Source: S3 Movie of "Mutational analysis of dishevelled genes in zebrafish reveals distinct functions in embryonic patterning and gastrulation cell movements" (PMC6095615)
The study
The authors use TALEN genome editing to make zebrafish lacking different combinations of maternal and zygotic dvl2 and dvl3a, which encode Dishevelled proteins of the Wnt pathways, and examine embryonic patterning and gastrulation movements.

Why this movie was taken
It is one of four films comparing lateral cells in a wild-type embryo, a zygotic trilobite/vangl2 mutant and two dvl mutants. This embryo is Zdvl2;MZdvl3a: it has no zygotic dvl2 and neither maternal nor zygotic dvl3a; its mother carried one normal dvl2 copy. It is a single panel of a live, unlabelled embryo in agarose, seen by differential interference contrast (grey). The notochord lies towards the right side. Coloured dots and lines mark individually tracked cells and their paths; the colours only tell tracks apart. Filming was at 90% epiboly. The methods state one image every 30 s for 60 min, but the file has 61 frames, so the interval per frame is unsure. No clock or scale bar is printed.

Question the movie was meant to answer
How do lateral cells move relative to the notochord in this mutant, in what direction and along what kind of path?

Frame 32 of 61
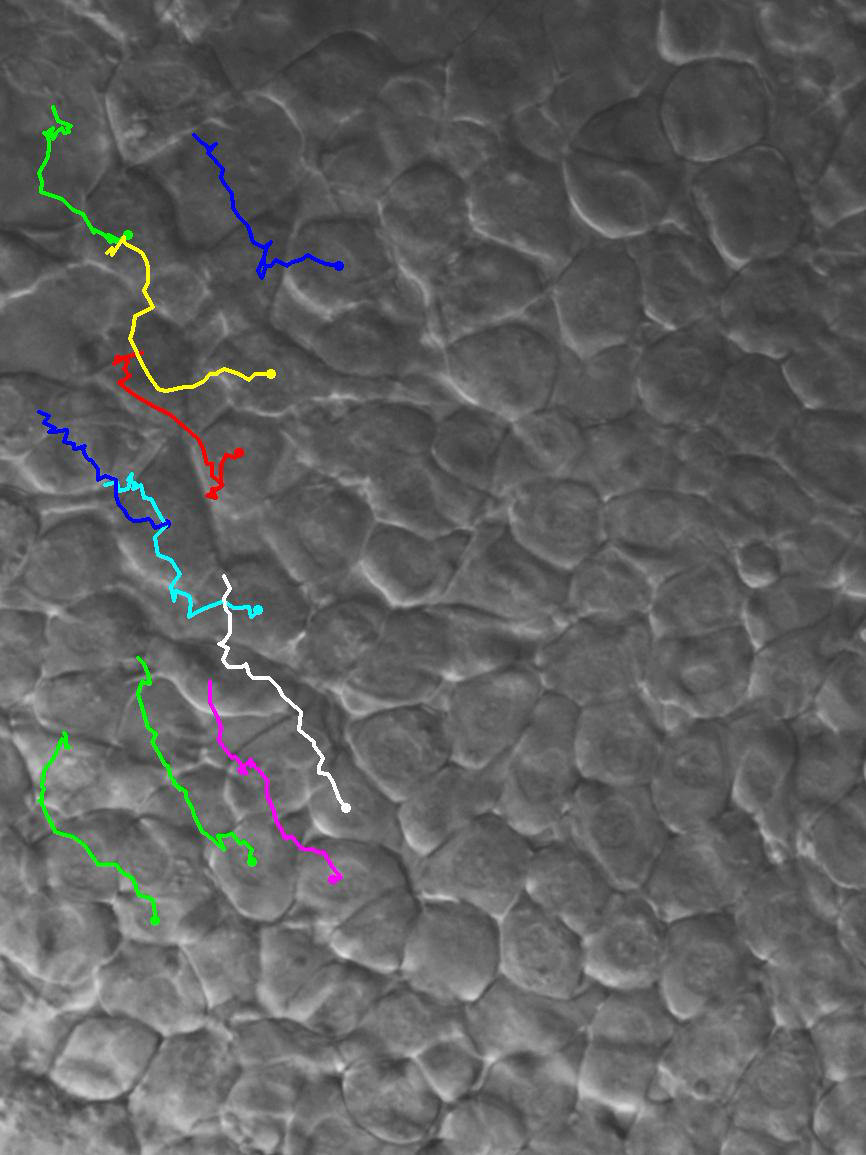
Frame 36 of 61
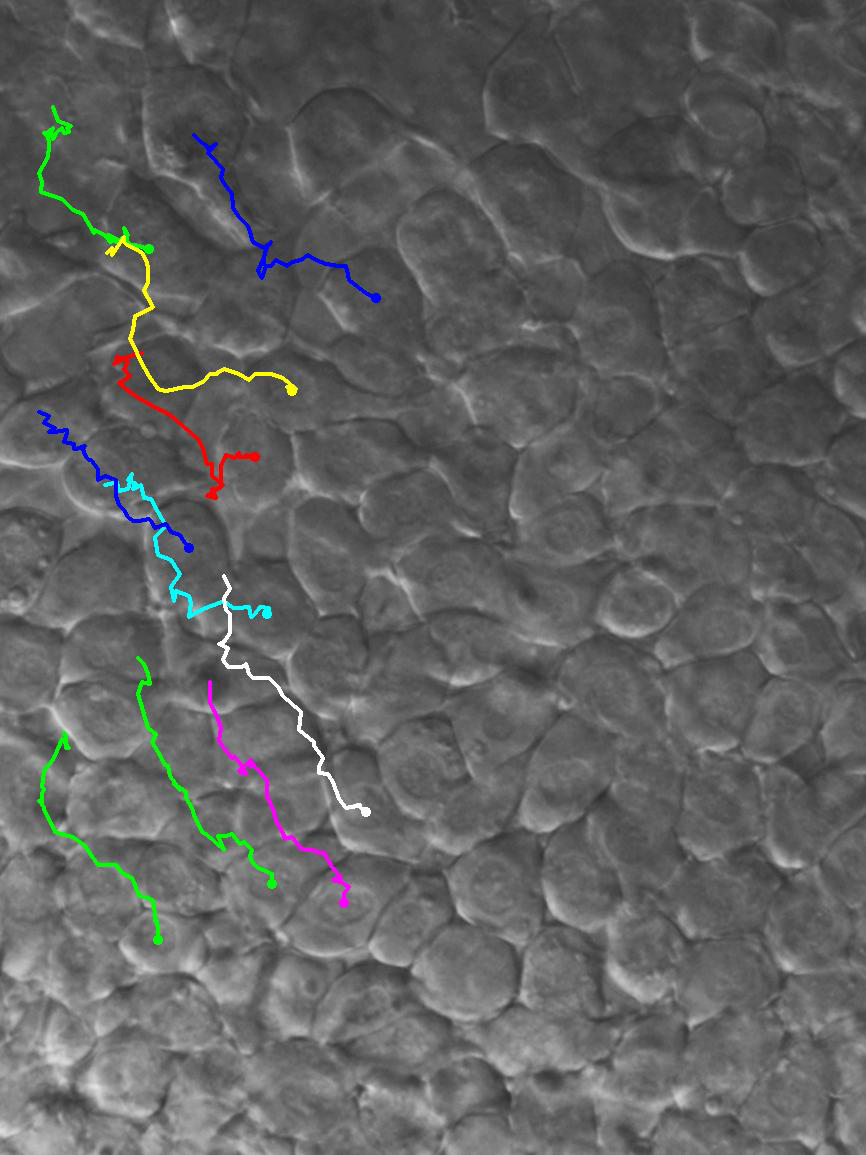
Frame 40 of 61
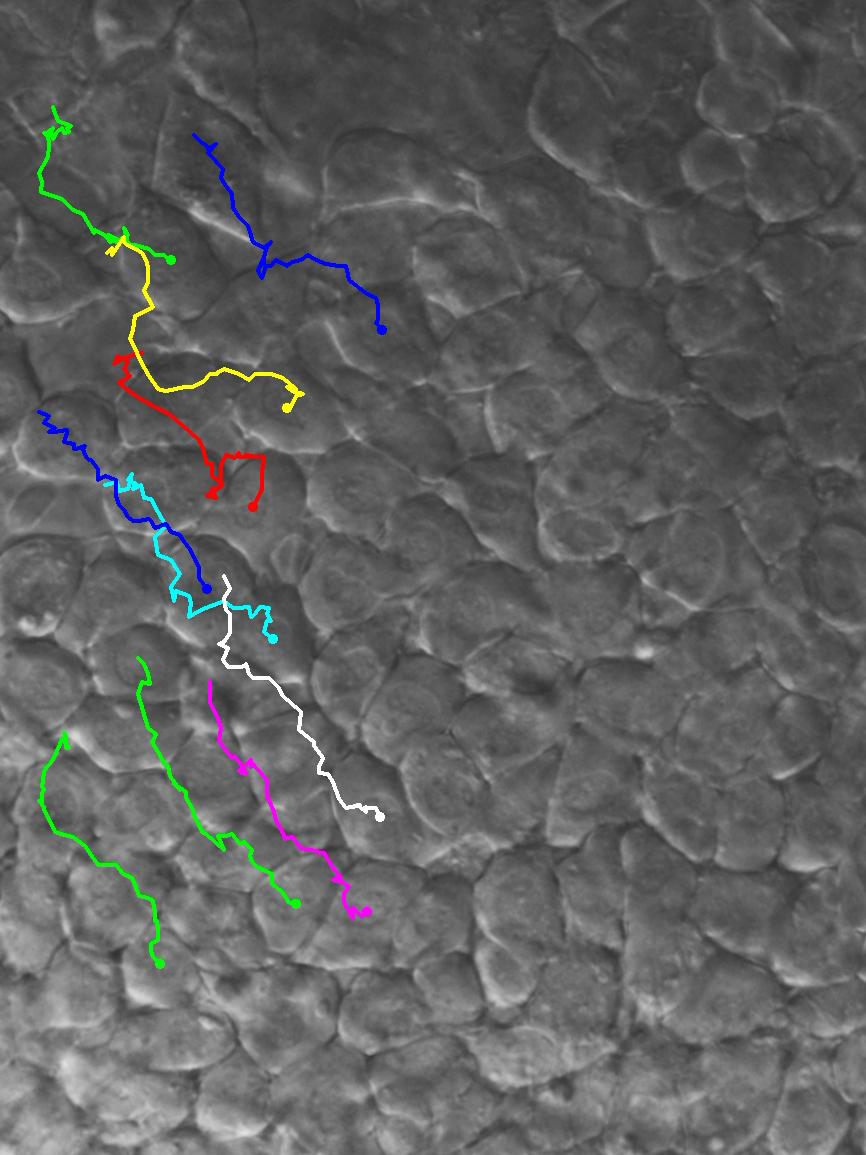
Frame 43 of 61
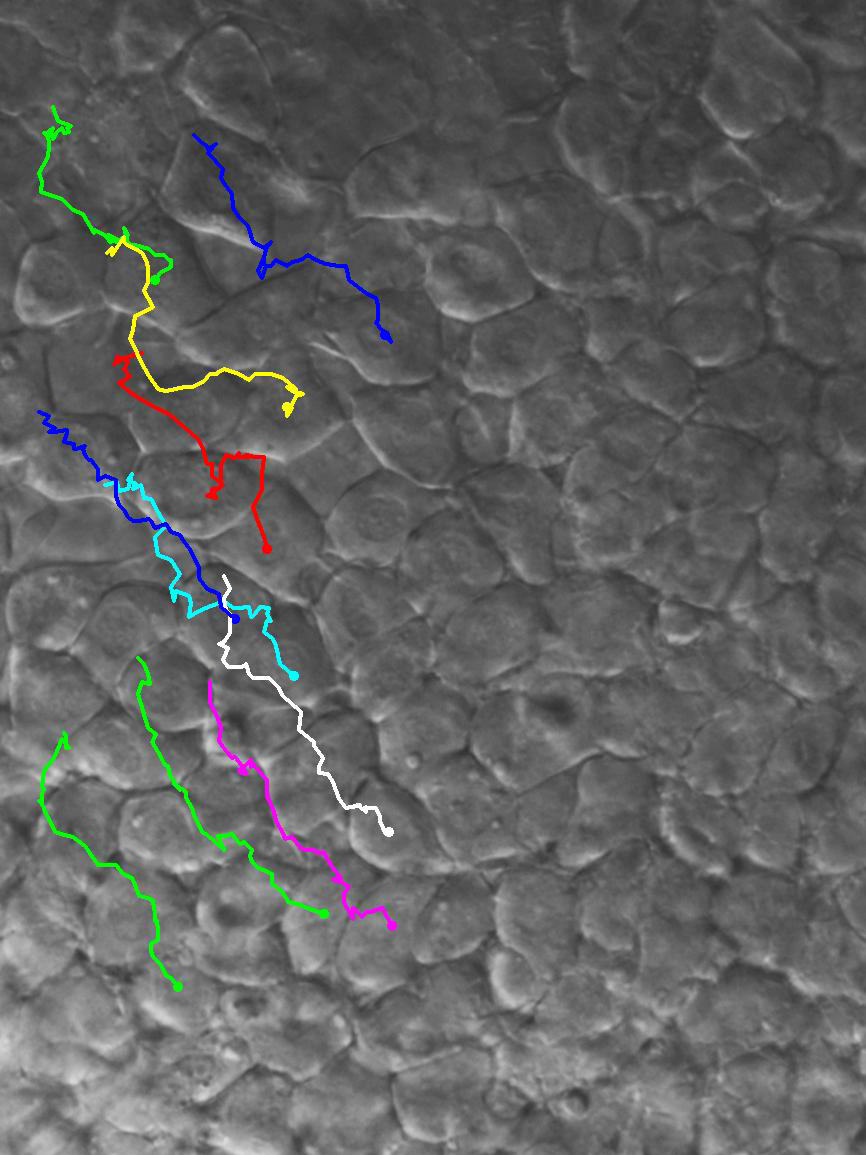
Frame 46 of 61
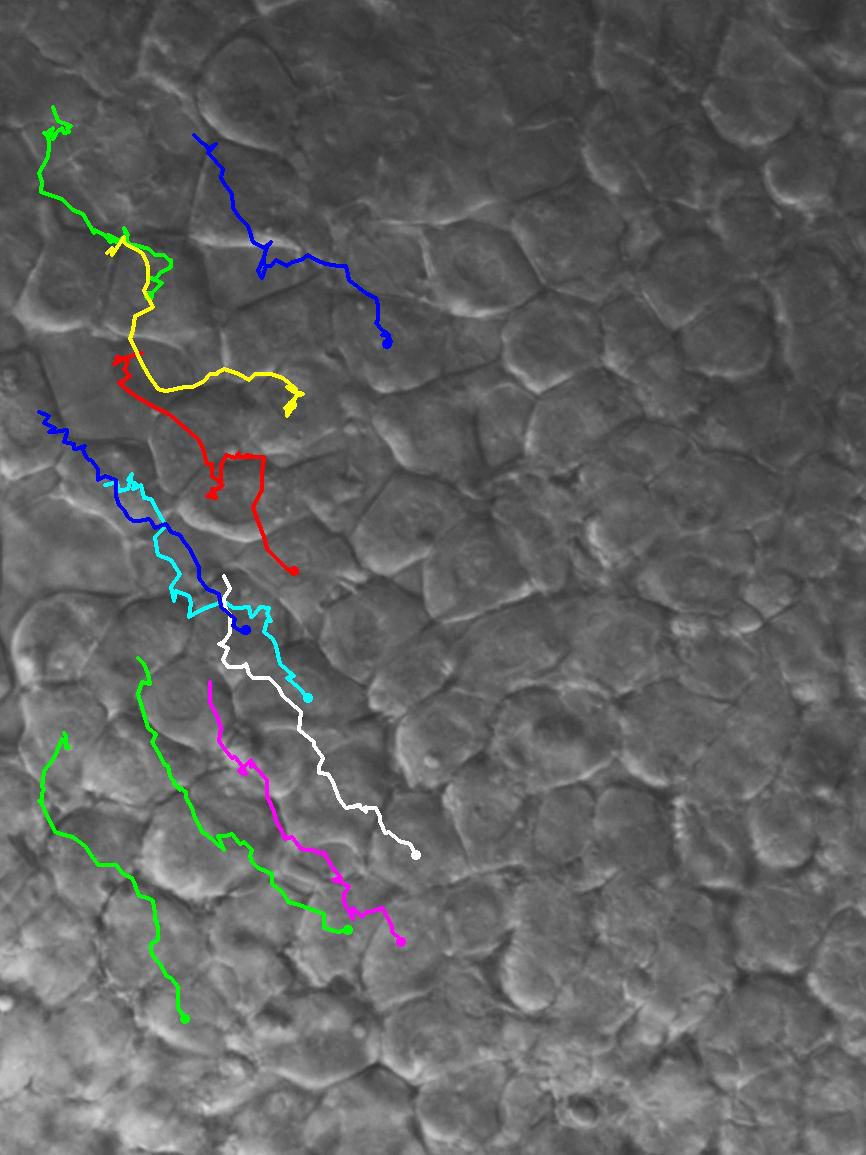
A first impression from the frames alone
The second medial bout seems to spread cell to cell from the lower end of the tracked group upward. Seen: after a stretch of travel along the notochord, turns toward the midline occur roughly in order of position. The cell at the top of the lower group turns near frame 33, the medial and middle lower cells near 38-42, three mid-group neighbours near 46-52, and the uppermost cell near 52-54. The most lateral lower cell and two upper cells do not fit cleanly. The first bout (about frames 13-26) is less ordered, although several upper cells turn late there too. The notes describe bouts shared by nearby cells, but not a travelling order. Inference: a turn may be relayed by contact, pulling or local flow, so that heading propagates through tissue whose own polarity is weak. Ten cells and two bouts could give this order by chance.

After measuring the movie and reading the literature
Neighbouring cells turn together; no wave shown
In one dishevelled-mutant fish embryo, neighbouring cells tended to change direction together, and three of the four tracked cells nearest the tail turned toward the midline before all six nearer the head, but with ten cells this could be chance and no spread from cell to cell could be shown.

The test that the claim most needs, a turn order beyond chance, came out against it. Among all ten tracked cells, turn time and axial position correlate at -0.55, p 0.10. A simpler step between a lower and an upper group also fails (p 0.06-0.19).

Lateral mesoderm cells at the end of zebrafish gastrulation should converge on the dorsal midline. In this Zdvl2;MZdvl3a embryo they drift diagonally, toward the notochord and the tail, as the paper reports. The first reader saw a second medial turn spreading from the posterior end upward.

The individual turns are in the pixels. Three of the four lower cells turn at about frames 35-42, before all six upper cells (44-57). The fourth turns near frame 50. Within the lower four the order is reversed, because the most anterior cell turns first; within the upper six there is none. With lighter smoothing one upper cell moves to frame 32, and other definitions of a turn flip the sign.

Some measurements favour a wave. The ten tracks give a weak bottom-first lag (p 0.03-0.05, uncorrected), and so does tissue flow sampled at the same points (p 0.04). The denser flow of the lateral strip shows no tilt. That null is weak evidence: the test found 16% of injected fronts at 2 px/frame, 56% at 3 and 88% at 5. A weak wave is therefore unproved rather than excluded.

What does hold in this film is local coherence. Nine of nine near pairs of cells have positively correlated heading signals (mean 0.43, against 0.10 for 18 far pairs), and this survives removal of whole-field drift (p 0.01). Five of five near pairs in the vangl2 film do the same; the wild-type and MZdvl2;MZdvl3a films show no significant difference. These are single embryos, so no genotype rule follows.

The other films do not rescue the order. The vangl2 tracks show it by one measure (rho -0.77, p 0.02), but their lag scan slopes the opposite way; the other two films' tracks do not show it. Dense flow tilts bottom-first in scattered single windows, wild type included, and top-first in another.

I hold, at about 70%, that neighbours change heading together and that ten tracks sampled too few patches to reveal an order. The cause of the shared turning is untested. The paper plots final tracks and straightness without timing. The nearest paper I opened shows runs and tumbles in lateral mesendoderm, even in isolated cells; only an order between neighbours would be new, and it is not shown.

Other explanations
1. Contact- or pull-relayed heading wave (about 9%). For: bottom-first lag in tracks and in flow at those points (p 0.03-0.05); full-film lag direction kept in 10 of 10 leave-one-out runs. Against: no order within either group, reversed in the lower four; in the late window 2 of 10 leave-one-out runs jump to the scan edge; no dense tilt. The residual after subtracting local flow shows no lag, but a relay would lie in the local flow too, so this does not count against it. Power is limited in both scans. The mechanism needs contact or force perturbation and denser single-cell tracks, which the film cannot supply.

2. Whole-field drift, embryo rotation or focus change as the main cause (about 9%). For: field-wide swings, SD about 0.6 px/frame; subtracting the field median weakens the full-film lag to p 0.25. Against: near-pair coherence and the late lag survive that subtraction (p 0.01; p 0.05); sharpness is steady. Slow rotation was not modelled.

3. A reproducible earlier turn of posterior tissue, without relay (about 12%). For: 3 of 4 lower cells precede 6 of 6 upper cells; similar order in S2 by one measure. Against: step p 0.06-0.19, one embryo, absent in S1 and S4 tracks, dependent on definition.

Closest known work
Nearest: PMC5010735 (passages read). Zebrafish lateral mesendoderm progenitors alternate runs and tumbles, even singly in MZoep hosts. Same: intermittent straight travel and turns in lateral mesendoderm. Differs: transplanted cells, earlier stages, no spatial order of turns. What would be new here is only an order of turns between neighbours, and that is not established.

PMC6023614 (passages read): less persistent mesendodermal migration in MZpitx2c mutants; no neighbour timing in the passages read.

PMC8481280 (passages read): whole-embryo velocity and strain maps in convergence and extension; coarse regional flow, no travelling heading front in the passages read.

PMC4022452 (passages read): coordinated neural plate movement that needs mesoderm; a different tissue.

PMC11360141 (search result only): pulling of follower rows in Xenopus mesendoderm; a lead for the relay idea, not a match.

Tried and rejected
- Four turn definitions x three smoothings x raw or mean-subtracted motion x two windows: sign depends on definition. In the first bout, peak of medial minus axial velocity gave rho -0.70 to -0.78 in raw data; the same measure reversed in the second bout.
- Position-shuffled lag scans in all four films. For S3 vx-vy over the film p 0.03; vx p 0.07; late windows 0.21 and 0.09.
- Drift and local-flow subtraction, leave-one-out and injected fronts in tracks: recovery 24% with no front, 40% at 3 and 72% at 5 px/frame.
- Dense tilt: a first scan gave -0.015 in the late lateral strip, lost when at least half the rows had to contribute (+0.005).
- My own earlier claim of a two-bloc step did not pass its test (p 0.06-0.19), so it is withdrawn from the title; my use of the flow-subtracted residual as evidence against a relay is also withdrawn.
- Kept out: S4 late-window dense tests (NaN), one lost track each in S2 and S4. First extraction returned nothing.
- No report of a heading wave in lateral mesoderm was found in ten searches of open papers.

